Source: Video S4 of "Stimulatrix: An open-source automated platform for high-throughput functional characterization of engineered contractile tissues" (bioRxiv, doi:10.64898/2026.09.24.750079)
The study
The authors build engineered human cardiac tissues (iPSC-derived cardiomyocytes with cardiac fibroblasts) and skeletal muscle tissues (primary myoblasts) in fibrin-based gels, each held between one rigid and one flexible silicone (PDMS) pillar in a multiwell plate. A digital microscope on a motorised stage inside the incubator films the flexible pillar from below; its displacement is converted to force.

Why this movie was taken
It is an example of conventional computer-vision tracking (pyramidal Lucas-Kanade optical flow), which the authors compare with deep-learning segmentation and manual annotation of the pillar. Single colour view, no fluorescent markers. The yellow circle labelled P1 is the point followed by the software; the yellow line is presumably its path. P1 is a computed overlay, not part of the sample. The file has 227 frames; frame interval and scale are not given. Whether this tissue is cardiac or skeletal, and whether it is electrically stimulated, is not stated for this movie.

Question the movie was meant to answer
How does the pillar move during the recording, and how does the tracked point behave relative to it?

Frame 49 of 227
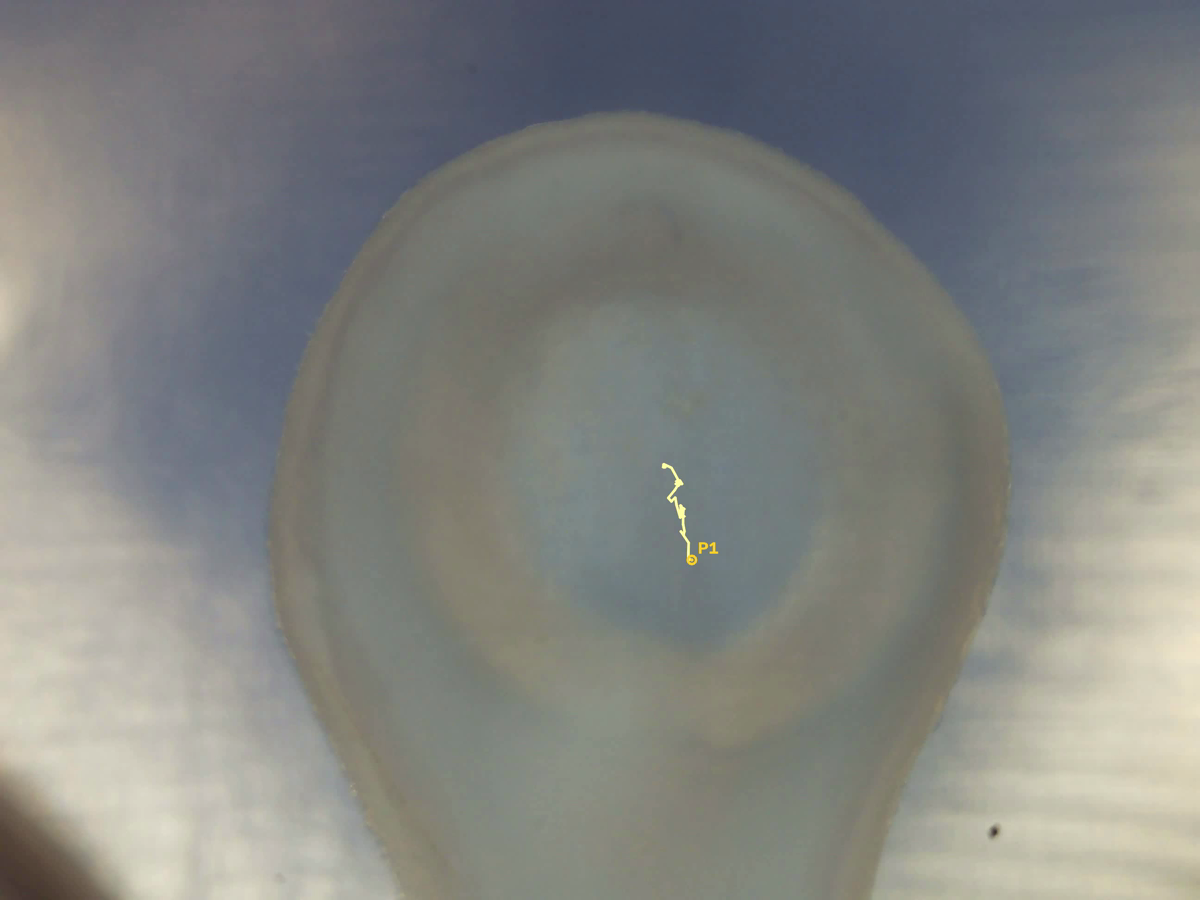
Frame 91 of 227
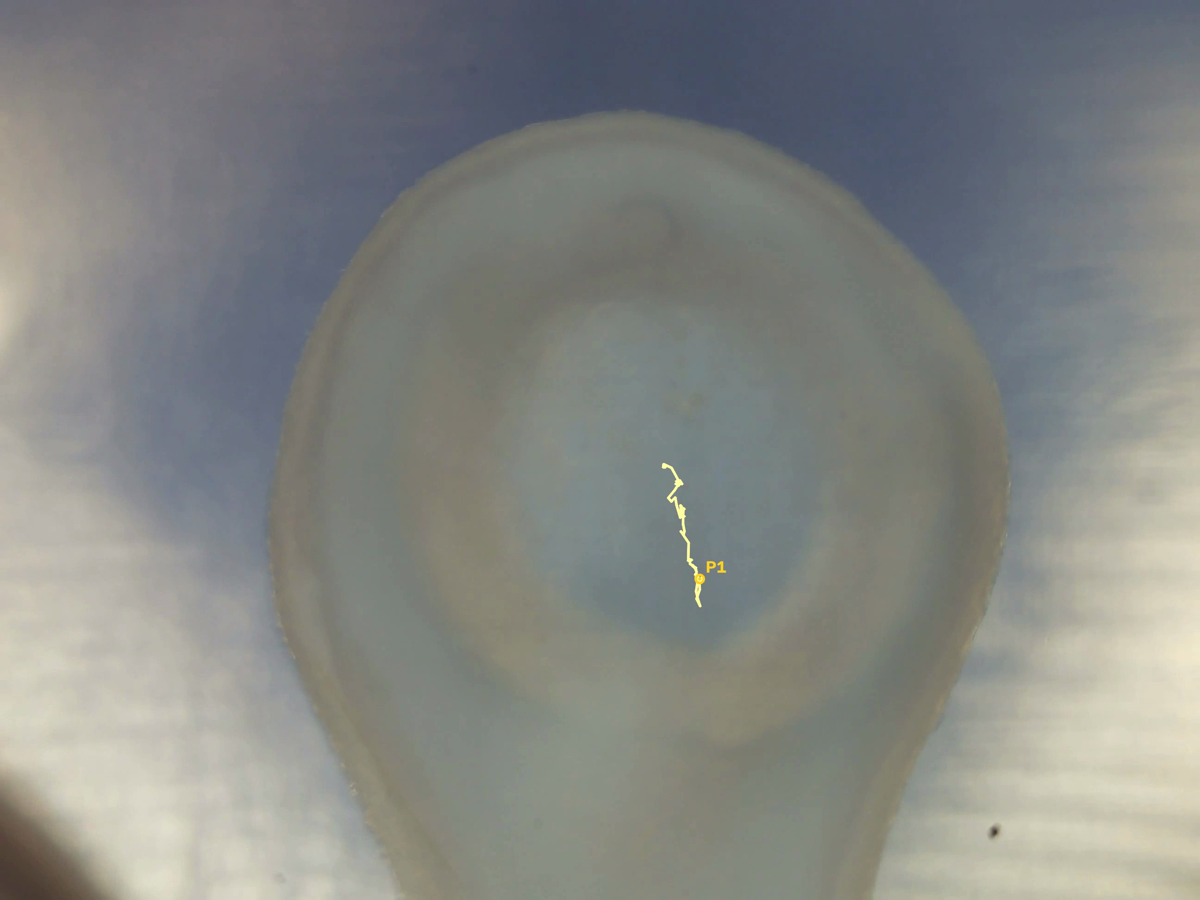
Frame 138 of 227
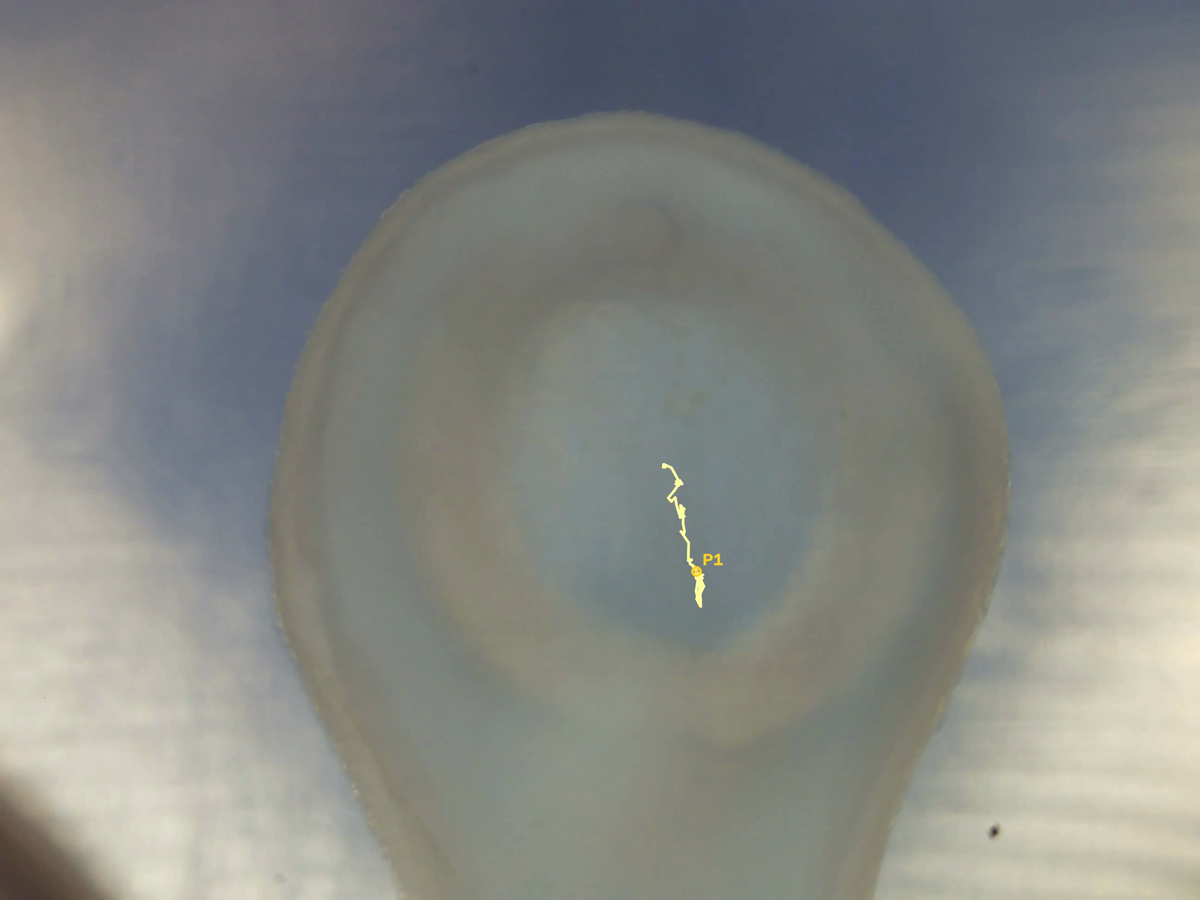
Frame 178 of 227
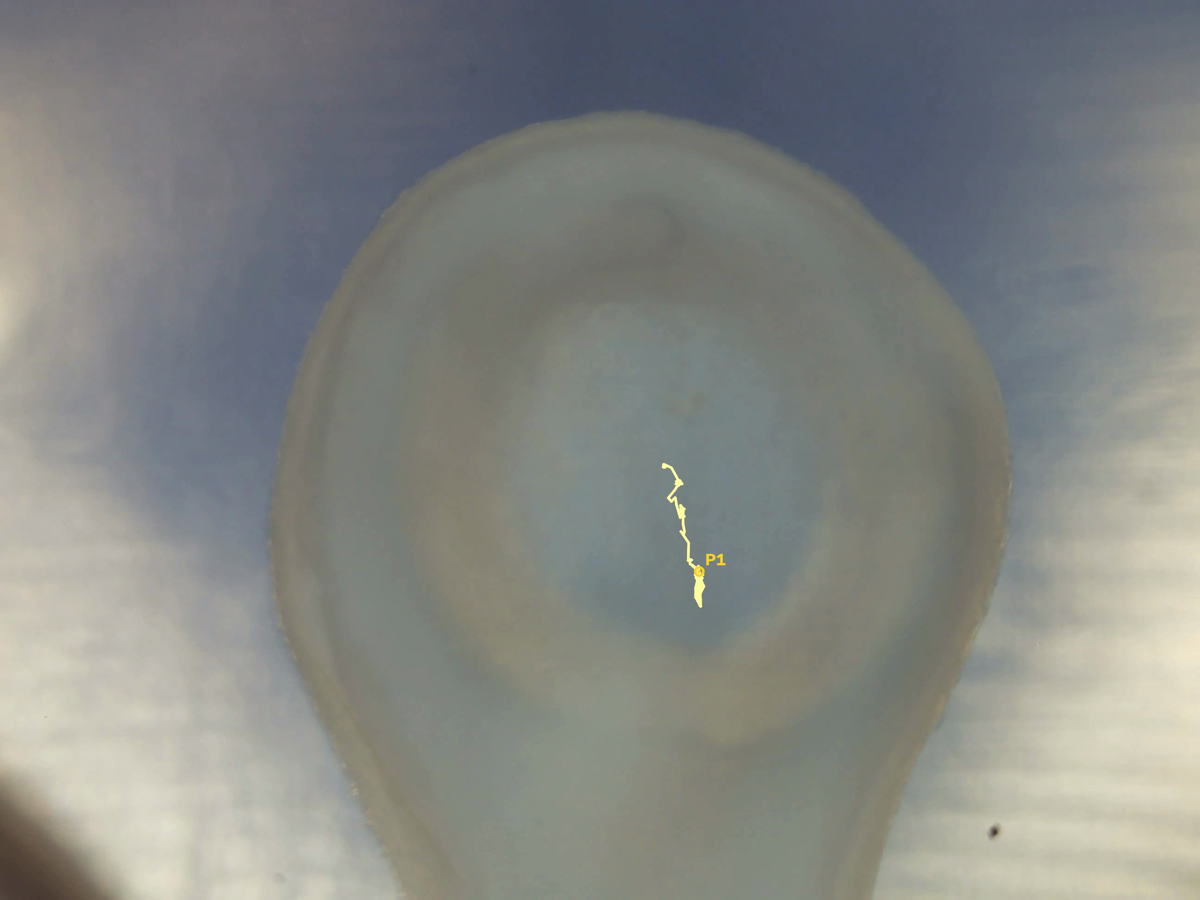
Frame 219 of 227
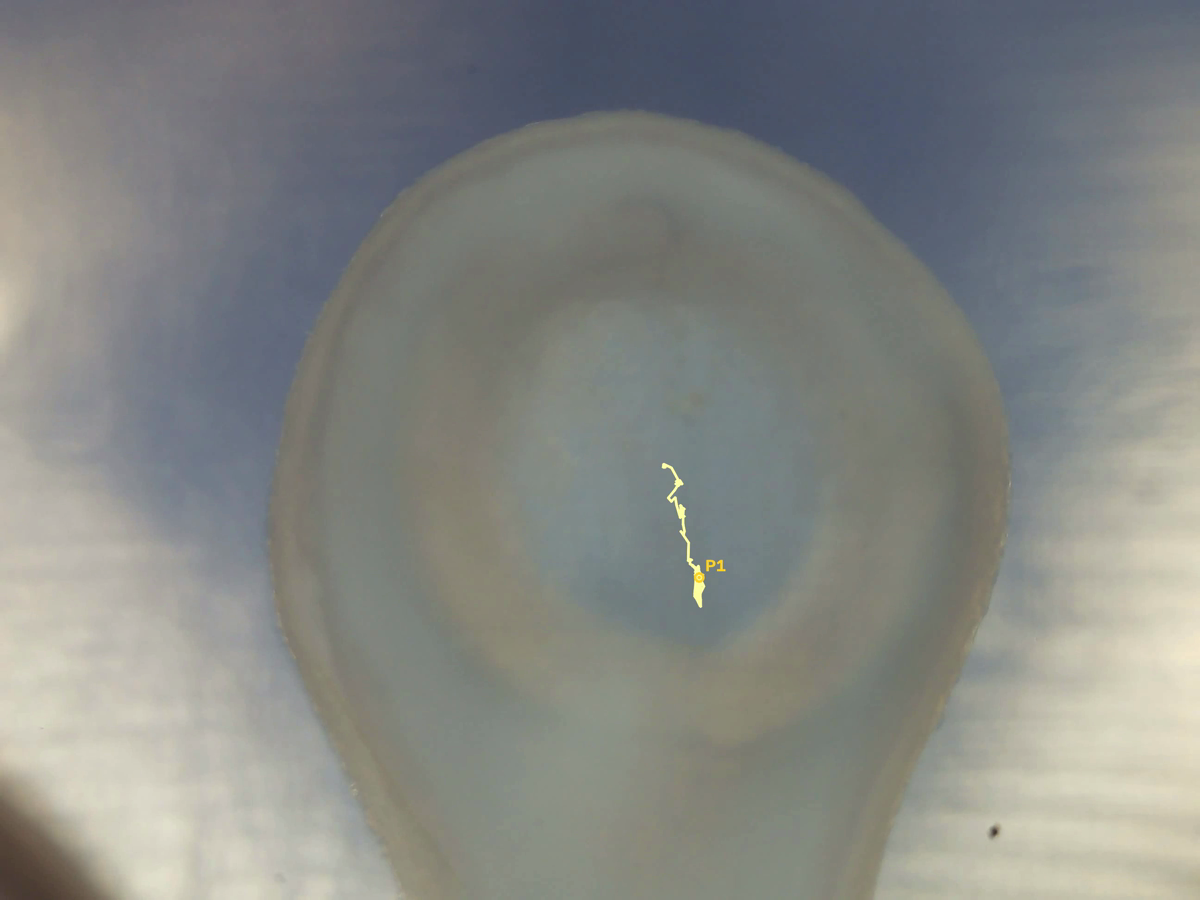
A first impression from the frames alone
Two pauses of about 1.5-1.7 beat intervals restart the rhythm at a new phase, as if a hidden event had reset the pacemaker. Seen: peaks fall near 20, 43, 80-81, 103, 126, 148, 171 and 193-194, and another pull starts at 225. Six peaks in a row are 22-23 frames apart, while the two long gaps (about 38 and 35 frames) are not whole multiples of that interval. The beat resumes at the old interval but a new phase. Known: simple exit block or one missed pacing pulse should give a gap near two intervals. Wenckebach-type block can give a shorter gap, but its beats usually speed up progressively beforehand, and intervals in the six-peak run show no such trend. Inference: an early activation that resets the pacemaker without moving the pillar would fit both gaps. It would fall about 12-15 frames after the last onset (near 53-54 and 202-205), soon after mechanical recovery. Pacemaker competition, changed pacing or uneven capture remain possible. Dropped frames would shorten gaps, not lengthen them.

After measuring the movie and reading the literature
Beating muscle strip pauses for 1.5–1.7 beats
In one recording, a lab-grown muscle strip that otherwise beats very evenly twice waits about one and a half to one and two-thirds beat lengths, and after the one pause that can be followed it beats on at its old pace; one missed beat does not explain this, and the cause was not tested.

What cannot be tested comes first: this movie has no electrical or calcium signal, no stimulus log and no timestamps, so the cause of its pauses is open.

The tissue pulls its flexible pillar with almost identical twitches. I followed the edge of the tissue cuff instead of the drifting point P1. Eight complete beats and two partial ones can be timed. The uninterrupted run has a cycle of 22.60 +/- 0.36 frames. Two of nine intervals are long: 37.65 and about 34.84 frames, or 1.67 and 1.54 cycles. The second rests on three frames of a beat cut off by the end of the file, so the return to the old rate is seen after one pause of two.

Both pauses are mechanically silent. A filter shaped like a beat returns about 100% on real beats and about 1% or less in mid-pause. In the windows proposed for a hidden event the raw trace stays within about 3% of a beat. The two beats after the first pause are about 2% larger, weakly compatible with a hidden beat or simply with a longer rest.

Could the recording have created the gaps? The pillar also vibrates sideways at a steady rate, which works as a clock. With its third harmonic it favours no lost or added frames in either pause, and it recovered two artificial deletions. Its phase wobbles slightly late in the first pause, but not enough to favour a skip. A single missed beat would give two full cycles, which neither gap does.

Any interval between one and two cycles can be written as an early reset plus one normal cycle, so the hidden-event reading fits but gains little support. A late discharge or a change of leading focus fits equally. Irregular pacing is not excluded. The authors say cardiac tissues beat spontaneously and skeletal ones do not, which makes unpaced cardiac tissue the likeliest setting, an inference.

Videos S5 and S7 show the same recording. Of three further recordings shown as traces in S2 and S3, one has two similar gaps (1.54 and 1.69 cycles) and two have none. I did not test frame continuity there. The passages found do not discuss pauses, and no figure viewed plots this recording; Figures 2 and 6 were not opened.

Irregular beating in engineered heart tissue is known, and phase resetting by imposed stimuli was measured in human stem-cell heart spheroids. This is a real, carefully timed example of a familiar kind. Long recordings with voltage or calcium imaging would be needed to test a hidden reset.

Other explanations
(1) Hidden early activation resetting the pacemaker (subset of the class above): about 10%. For: gaps equal one cycle plus 0.67 and 0.54 cycle (A: 0.54, 0.69); the beat after pause 1 is about 2% larger, which a hidden premature beat or simply a longer rest could give. Against: any gap between one and two cycles can be written this way; no movement seen in either pause; an activation after mechanical recovery would have to stay confined.
(2) Simple missed beat or exit block: below 5%. Predicts 45.2 frames; 0 of 2 gaps fit, nor do A's 2.
(3) Missed beat plus dropped frames: below 3%. Needs about 7-8 and 10 lost frames; disfavoured by 85 or more log units. Not tested in A.
(4) Inserted or repeated frames: below 2%. No duplicates; a 12-frame skip in gap 1 is the nearest competitor, worse by 31 log units.
(5) Changed or irregular pacing, or partial capture: about 15%. No stimulus log. A fast clock near 3.8 frames would roughly fit 6, 10 and 9 ticks, but so fine a grid fits almost any ratios.
(6) Wenckebach-type block: about 3%. No progressive shortening before gap 2; gap 1 not testable.

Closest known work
Nearest opened: PMC12900431 (keyword passages): phase response curves of hiPSC-cardiomyocyte spheroids; after each stimulus the cycle is re-established, perhaps with a shift of phase; applied to parasystole. Same: resumed cycle length with shifted phase. Differs: imposed optical stimuli with voltage imaging. Left as new: only the description of unexplained gaps of 1.54-1.67 cycles in one force recording; no mechanism.
PMC3197640 (keyword passages): fibrin-based human engineered heart tissue, video-optical force; regular at baseline, irregular beating (RR scatter) with proarrhythmic drugs. Gap ratios not analysed in the passages read.
PMC13002374 (keyword passages): beat irregularity in iPSC atrial tissue after inflammation or gene knock-down; irregularity measured as a standard deviation.
PMC6773847 (keyword passages): beat-rate variability of human stem-cell cardiomyocytes on electrode arrays.
PMC8178324 and PMC4160570: search openings only, not opened.

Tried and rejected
P1 was not used as a displacement measure, because it drifts during the exposure ramp (frames 1-62). Dropped or repeated frames: rejected by the vibration clock with two deletion controls; the fundamental alone was blind to 7- and 12-frame skips, so its harmonic was added. Hidden weak twitch: none found above about 3%. Single missed beat: rejected by interval length. First tracking and template scripts failed on software errors and were redone. In a check the B and C traces contained spurious peaks from a cursor or tooltip and a tracking glitch; these were excluded before measuring intervals.
Against a clean result: gap 2 rests on three upstroke frames; the two beats after pause 1 are about 2% larger; the clock phase wobbles late in gap 1; 2 of 3 other recordings lack pauses.

